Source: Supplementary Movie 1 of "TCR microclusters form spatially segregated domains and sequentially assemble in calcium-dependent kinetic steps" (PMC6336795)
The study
The authors drop T cells, mostly the human Jurkat line, onto glass coated with an activating anti-CD3 antibody. They film fluorescently tagged signalling proteins at the contact surface, where small clusters called TCR microclusters form, to study how these clusters are organised in space and time.

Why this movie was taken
It is part of the basic description of microclusters at high resolution, and goes with Figure 1a. One Jurkat cell expresses TCRζ-Halo labelled with the dye JF646 (red), a subunit of the receptor, and ZAP70-Emerald (green), a kinase known to bind TCRζ. Where both signals overlap, the merged colour is yellow to orange. Live TIRF-SIM shows only the cell surface close to the glass, with about 100 nm resolution. Single merged panel, 1 frame per second, 60 frames, 37 °C according to the methods. No clock or scale bar is visible in the frames seen; the time since first contact with the glass is not stated.

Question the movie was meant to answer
Where and when does each of the two proteins appear at the contact surface, and how do their positions and timing compare?

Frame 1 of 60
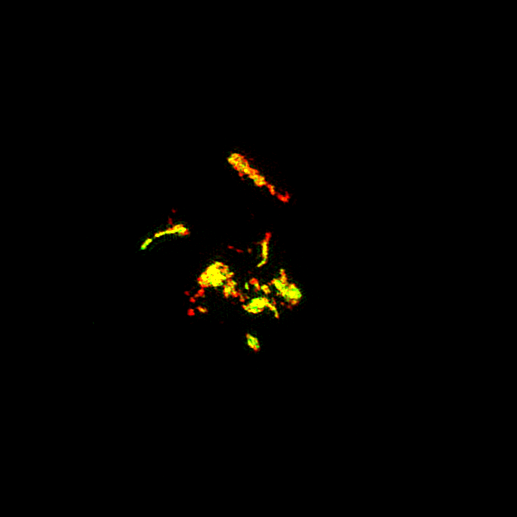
A Jurkat T cell is making early, patchy contacts with glass coated with anti-CD3, which stands in for antigen by binding the CD3 chains that assemble with TCRζ. From other work, engaged receptors are phosphorylated by Lck on paired tyrosines (ITAMs) in CD3 and ζ; ZAP70 docks there from the cytosol through its tandem SH2 domains, is activated, and phosphorylates LAT and SLP-76 to pass the signal on. TCRζ therefore marks where receptor-bearing membrane lies against the glass, and ZAP70 where the kinase has been recruited, so the movie can test whether the two share the same place and how far apart they arrive.

The cell has not yet spread: it touches through several separate patches and narrow, finger-like strips, probably microvilli or membrane folds lying on the glass, with membrane between them too far away for TIRF to detect. These are not the very first moments of contact, because ZAP70 already overlaps TCRζ across the larger patches and along most strips, strongly enough to saturate the display in places. Small TCRζ spots beside the largest patch and the tips of some strips show little ZAP70. These may be newer contacts whose receptors are not yet phosphorylated, though a single frame cannot give their age, and faint ZAP70 could fall below the display threshold.

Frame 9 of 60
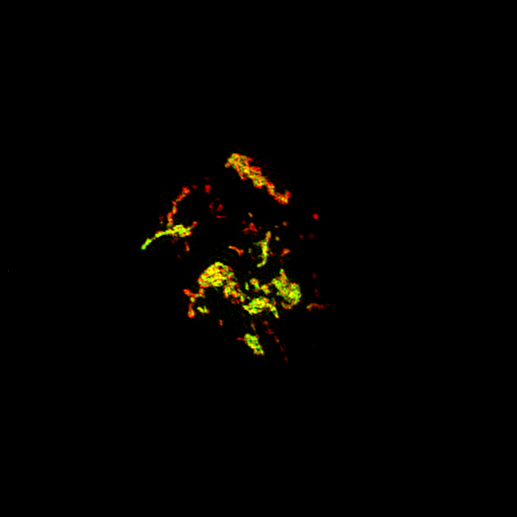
The T cell is adding new contacts faster than it loads them with kinase, so TCRζ appears first and ZAP70 follows. A short TCRζ stub on the strip at the cell's left side lengthens within about 3 s into a beaded branch, and more TCRζ spots land between the older patches and beyond them, probably as further microvilli or folds reach the anti-CD3. Most start with little detectable ZAP70. The branch base shows its first ZAP70 by frames 4 to 5 and has clearly more by frame 9, while the latest spots remain almost purely TCRζ.

The TCRζ-rich spots beside the largest patch and the strip tips have also gained ZAP70, which supports the earlier guess that they were young contacts. A lag of several seconds fits the time needed for Lck to phosphorylate ITAMs before ZAP70 can dock, although weak early ZAP70 could be missed. The older patches barely move, as expected for receptors held by immobilised antibody. Several lower ones still gain ZAP70 over the first 4 s while their TCRζ dims, so kinase docking was unfinished there too. The TCRζ dimming itself is probably dye bleaching rather than receptor loss.

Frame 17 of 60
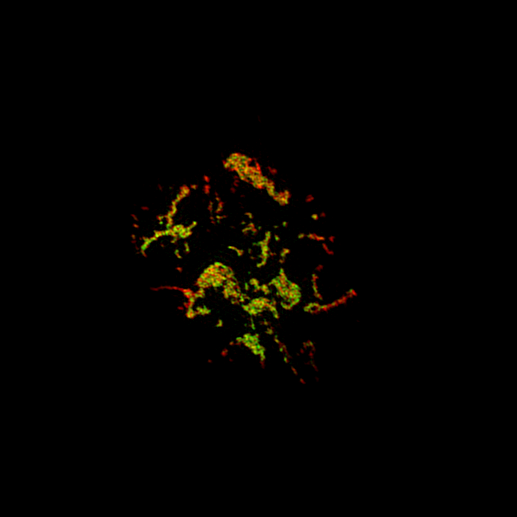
The T cell is widening its contact at the edges while kinase catches up behind, so the age of each contact shows in its ZAP70 content. On the right side a short TCRζ strip grows outward, but a separate TCRζ spot lands beyond its end at about frame 10 and the gap between them fills by frames 12 to 13. One membrane finger touching down at two points and then settling would do this better than steady growth at a tip. ZAP70 follows the same order: it builds up at the inner end, appears on the outer spot about 2 to 3 s after that spot lands, and is weakest in the stretch that closed last. Another thin TCRζ strand extends from the arm beside the largest patch from about frame 11 and still carries only traces of ZAP70, and new spots appear around the rim.

The left branch and several central spots, TCRζ-rich at frame 9, now carry clear ZAP70 without having moved, which supports local docking from the cytosol onto receptors already in place. A group of spots below the top patch, which landed around frame 7, has been taking up ZAP70 since about frame 11 but remains mostly TCRζ, so sites differ in how quickly and how fully they load. Older patches keep their positions and outlines but dim in both signals, which could be bleaching.

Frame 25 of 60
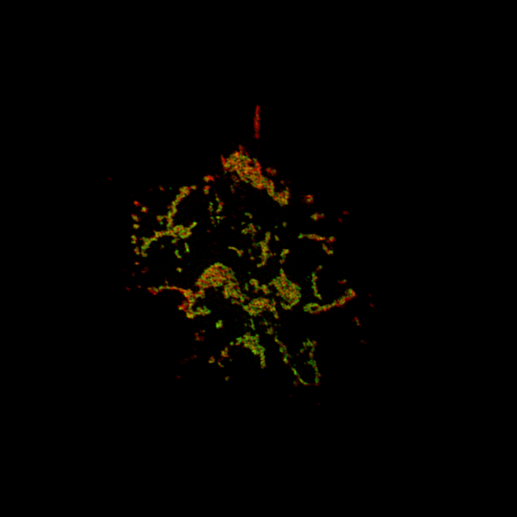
The T cell is still advancing its rim, and ZAP70 keeps catching up on receptors already placed there. A new TCRζ strand appears beyond the top patch at about frame 17, starting as an isolated spot and lengthening mostly back toward the cell over about 5 s. A membrane finger already extended and now settling onto the anti-CD3 would do this; outward growth at the tip would not. Its first ZAP70 traces appear about 4 s after it lands and form a faint line along it by frame 25, but they stay very weak next to its TCRζ. Docking has therefore begun there too, only at a low level.

The strand beside the largest patch, the outer right strip and many left-rim spots have meanwhile gained ZAP70 in place. The two lower strands also load kinase and join into a loop, while fresh TCRζ-rich spots land farther out. In the older patches, the balance now shifts back toward TCRζ as ZAP70 fades faster than TCRζ, so the earlier relative loss of TCRζ was not a lasting trend. Emerald bleaching or net ZAP70 release could explain this; activated ZAP70 is known to leave ITAMs to reach its targets (PMC7949058).

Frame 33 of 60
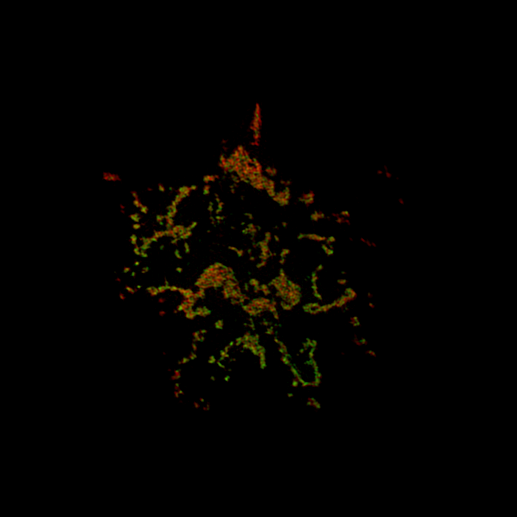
The T cell keeps spreading its footprint outward, and kinase loading follows within seconds but to very different levels. Beaded TCRζ contacts now trace an arc along the lower left rim, and the inner, older beads already carry ZAP70 while the outermost are still mostly TCRζ. New TCRζ spots also land well beyond the right side, and a faint spot far out at the upper left grows into a short strip whose first ZAP70 traces appear from about frame 30. Such arcs probably mark where an actin-driven edge touches down.

A lower right spot and several left-rim spots gain ZAP70 within about 3 to 5 s. The strand above the top patch broadens toward the cell, and its ZAP70 more than triples over these 8 s, yet relative to TCRζ it carries only about half as much kinase as the old top patch beside it. That patch is itself ZAP70-poor compared with the lower patches, so part of the difference may be uneven two-colour illumination rather than biology. Older patches stay put, with no inward transport yet, and continue shifting toward TCRζ; bleaching and ZAP70 release still cannot be separated.

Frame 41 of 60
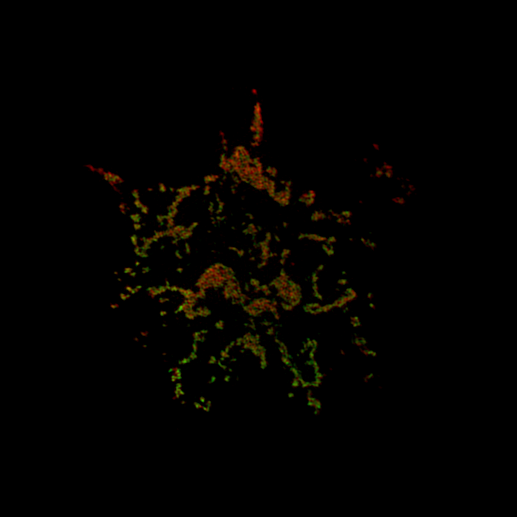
The T cell is now loading ZAP70 onto the contacts its edge laid down earlier, while thin protrusions keep placing fresh TCRζ beyond them. Along the lower left arc, outer beads that were mostly TCRζ at frame 33 gain strong ZAP70 within about 4 to 7 s without moving, so receptor engagement precedes kinase docking there too.

The upper left strip shows both stages at once: its original body keeps gaining ZAP70, while a thin outward extension, growing from about frame 38, is still almost purely TCRζ. This contact lengthens away from the cell, unlike the top strand, probably as a filopodium-like finger grows or progressively settles. A new TCRζ spot also lands beyond the top strand, whose own ZAP70 is still rising but remains low next to its TCRζ, and sparse TCRζ spots multiply off the upper right, the first of them now gaining ZAP70.

Lower contacts thus end up with more ZAP70 per TCRζ than upper ones, and the difference in level is larger than the difference in when ZAP70 starts. More docking sites in the lower contacts could cause this, but uneven two-colour illumination could too, since old and new contacts share the same trend. The older patches stay fixed and keep dimming.

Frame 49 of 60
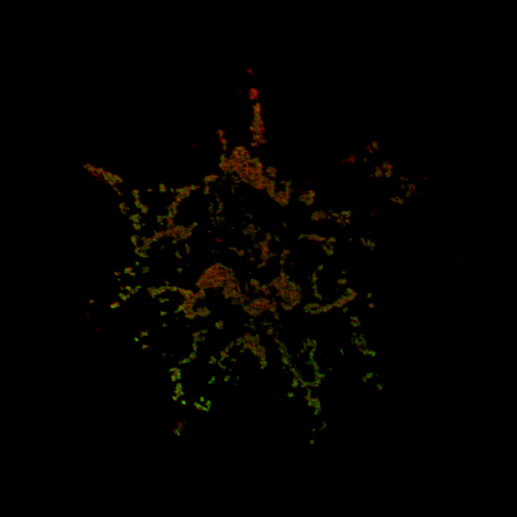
The T cell completes kinase loading on the protrusion that was splitting into old and new parts: the upper left finger's outward extension, almost purely TCRζ at frame 41, gains ZAP70 from about frame 42 and carries it along its length by frames 48 to 49. Several outlying lower left and lower right spots do the same in place. Beyond the lower rim, new TCRζ contacts appear from about frame 42 to 44 and show their first ZAP70 within roughly 2 to 4 s. One faint far-left spot shows both proteins from frame 43, with ZAP70 the brighter for a few frames, but it is too weak to reverse the order seen elsewhere. The top spot enlarges and gains its first ZAP70 traces about 3 to 4 s after landing, though it remains strongly TCRζ-rich. Very faint TCRζ traces also appear far beyond the right side from about frame 48.

Inside the footprint, a single compact TCRζ spot appears at full brightness within 1 s at frame 44, stays put and takes up no ZAP70 by frame 49. Elsewhere contacts brighten over several seconds, so this may be a TCRζ-carrying vesicle arriving just beneath the membrane rather than a new contact; nothing here identifies it.

Because new sites still brighten in ZAP70, a fluorescent cytosolic pool remains; dimming in old patches therefore suggests slow exchange with bleaching, or fewer docking sites.

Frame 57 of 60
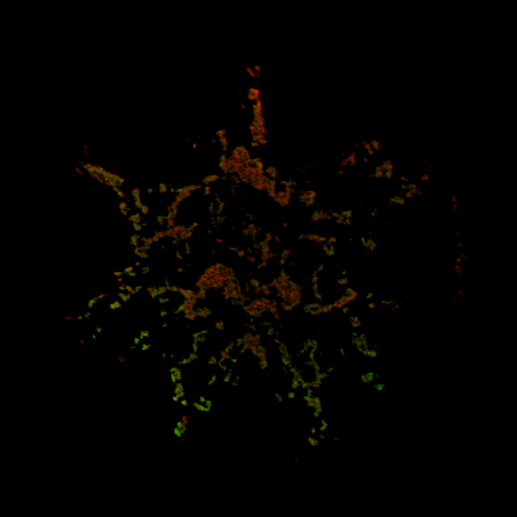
The T cell is still spreading outward as recording nears its end, and ZAP70 again trails TCRζ at the new sites. The faint TCRζ traces far beyond the right side strengthen into a broken arc between about frames 50 and 57, with traces of ZAP70 from about frame 52. The gap behind it suggests a lifted lamella or ruffle touching down at its edge, rather than a contact advancing continuously. TCRζ spots also land farther out at the left and just beyond the upper left finger.

Contacts made before frame 49 load in place: the far-left strip gains ZAP70 as it lengthens, and so does the lower left cluster. There the outer part, which received TCRζ first, also fills with ZAP70 first, and the inner part follows about 3 s later for both proteins. Loading order thus tracks when each stretch touched down, not distance from the cell centre. The top spot goes on gaining ZAP70, which roughly triples but stays low relative to TCRζ, and the spot beyond it enlarges with only traces of kinase. The compact interior TCRζ spot still has almost none after 13 s.

The older patches remain fixed and TCRζ-rich. TCRζ brightens in a step at frame 53 over the whole footprint, so some of their latest shift toward TCRζ is probably optical.

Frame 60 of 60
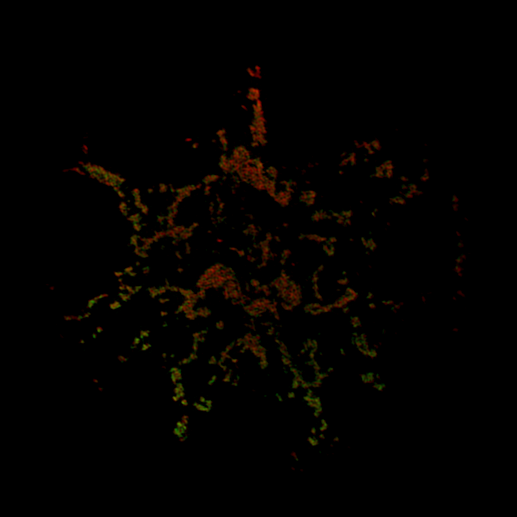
The T cell is still reaching outward as the recording ends, with ZAP70 still trailing TCRζ. The upper left finger puts out a thin TCRζ extension within about 2 s, almost without ZAP70, while its older body keeps both proteins. It is probably repeating the earlier growth or settling of a protrusion. New TCRζ spots also land beyond the left and lower left rim, and a faint one beside the top patch brightens, all with little or no kinase. Some small outer spots at the lower left and lower right gain ZAP70 in place within these 3 s, even though ZAP70 fades by about a tenth at most other sites, whereas the outermost top contacts and the right arc remain TCRζ-rich.

Across the minute, the two proteins share contact sites but usually arrive in sequence, most often about 3 to 6 s apart, as expected if ITAM phosphorylation must precede docking. The interior TCRζ spot is an exception: after 16 s it still has almost no ZAP70. Older patches remain fixed and TCRζ-rich; bleaching and ZAP70 release cannot be separated here.

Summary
A T cell reads anti-CD3 on the glass by bringing its receptors against it. From other work, Lck then phosphorylates TCRζ and CD3 ITAMs, and ZAP70 docks there from the cytosol. At frame 1 the Jurkat cell touches through a few patches and strips, most already carrying both proteins. Over the next minute it enlarges its footprint discontinuously: new TCRζ spots and strands land beyond the older contacts, probably as microvilli, filopodia or lamella edges settle. Examples are the left branch by frame 9, the top strand by frame 25, the lower left arc by frame 33 and the far right arc from about frame 48. ZAP70 then builds up on these sites without their moving, usually starting about 3 to 6 s after TCRζ, but to very different levels: high at the bottom, low at the top. Older patches stay fixed, with no inward transport; both signals dim, and ZAP70 fades faster than TCRζ from about frame 17, so they become TCRζ-rich. Bleaching and ZAP70 release could both contribute. Spreading continues at frame 60.

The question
Both proteins appear at the same contact sites, first in a few early patches and then at successively more peripheral spots and strands. TCRζ appears first at nearly all new sites and ZAP70 follows in place, with a median delay of 4.5 s (middle half 3.4 to 5.9 s) when each signal is scaled to its own maximum. The left branch (frames 1 to 17), the lower left arc (25 to 49) and the upper left finger (38 to 49) show this best. Within strands that touch down piecemeal, such as the right strip and the lower left cluster, ZAP70 follows the order in which each stretch landed. The few sites where ZAP70 seems first are faint and mostly low in the cell, where TCRζ is weak.

The order is unlikely to be a dye effect: in the companion movie, ZAP70-Emerald precedes LAT carrying the same type of Halo label by about 5 to 6 s. The movie answers site and order clearly, and the delay only approximately: very weak ZAP70 may fall below display, the frame 1 patches had already loaded, and a later study of this system judged the 37 °C lags too short to quantify reliably and worked at 21 °C (PMC11703918). Finer positions inside patches, where the signals look mottled, remain unresolved.

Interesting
Contacts at the bottom of the cell peak with over three times as much ZAP70 per TCRζ as those at the top, yet ZAP70 starts only about 2 s later at the top. The top strand looks kinase-free in the merged view but shows ZAP70 about 4 s after landing. I am confident of the difference in level but not of its cause: early patches share the same trend, so uneven illumination may explain much of it. A phospho-ITAM reporter alongside ZAP70, with flat-field correction and swapped fluorophores, would test it.

A compact TCRζ spot appears inside the footprint within 1 s (frame 44) and takes up almost no ZAP70 for 16 s. It may be a receptor-carrying vesicle rather than an engaged contact. I am sure of the event and unsure of its identity; a vesicle marker or a pH-sensitive tag facing outward on the receptor would test it.

Older patches shift toward TCRζ while young lower sites still fill to similar ZAP70 levels throughout, so the cytosolic pool is not exhausted. Receptors in old patches may lose docking sites, or bound kinase may exchange slowly and bleach. Activated ZAP70 is known to leave ITAMs (PMC7949058), but this movie cannot show that it does so here, and a step in TCRζ brightness at frame 53 adds to the late shift. FRAP of ZAP70 in old and new patches would separate these.

The top strand lengthens back toward the cell (frames 17 to 23), the right strip joins an outer spot that landed first (10 to 13), and the right arc appears across a gap (48 to 57). Membrane already extended probably lands before filling inward. I am fairly confident; a membrane dye with lattice light-sheet imaging, with and without Arp2/3 or formin inhibitors, would test it.

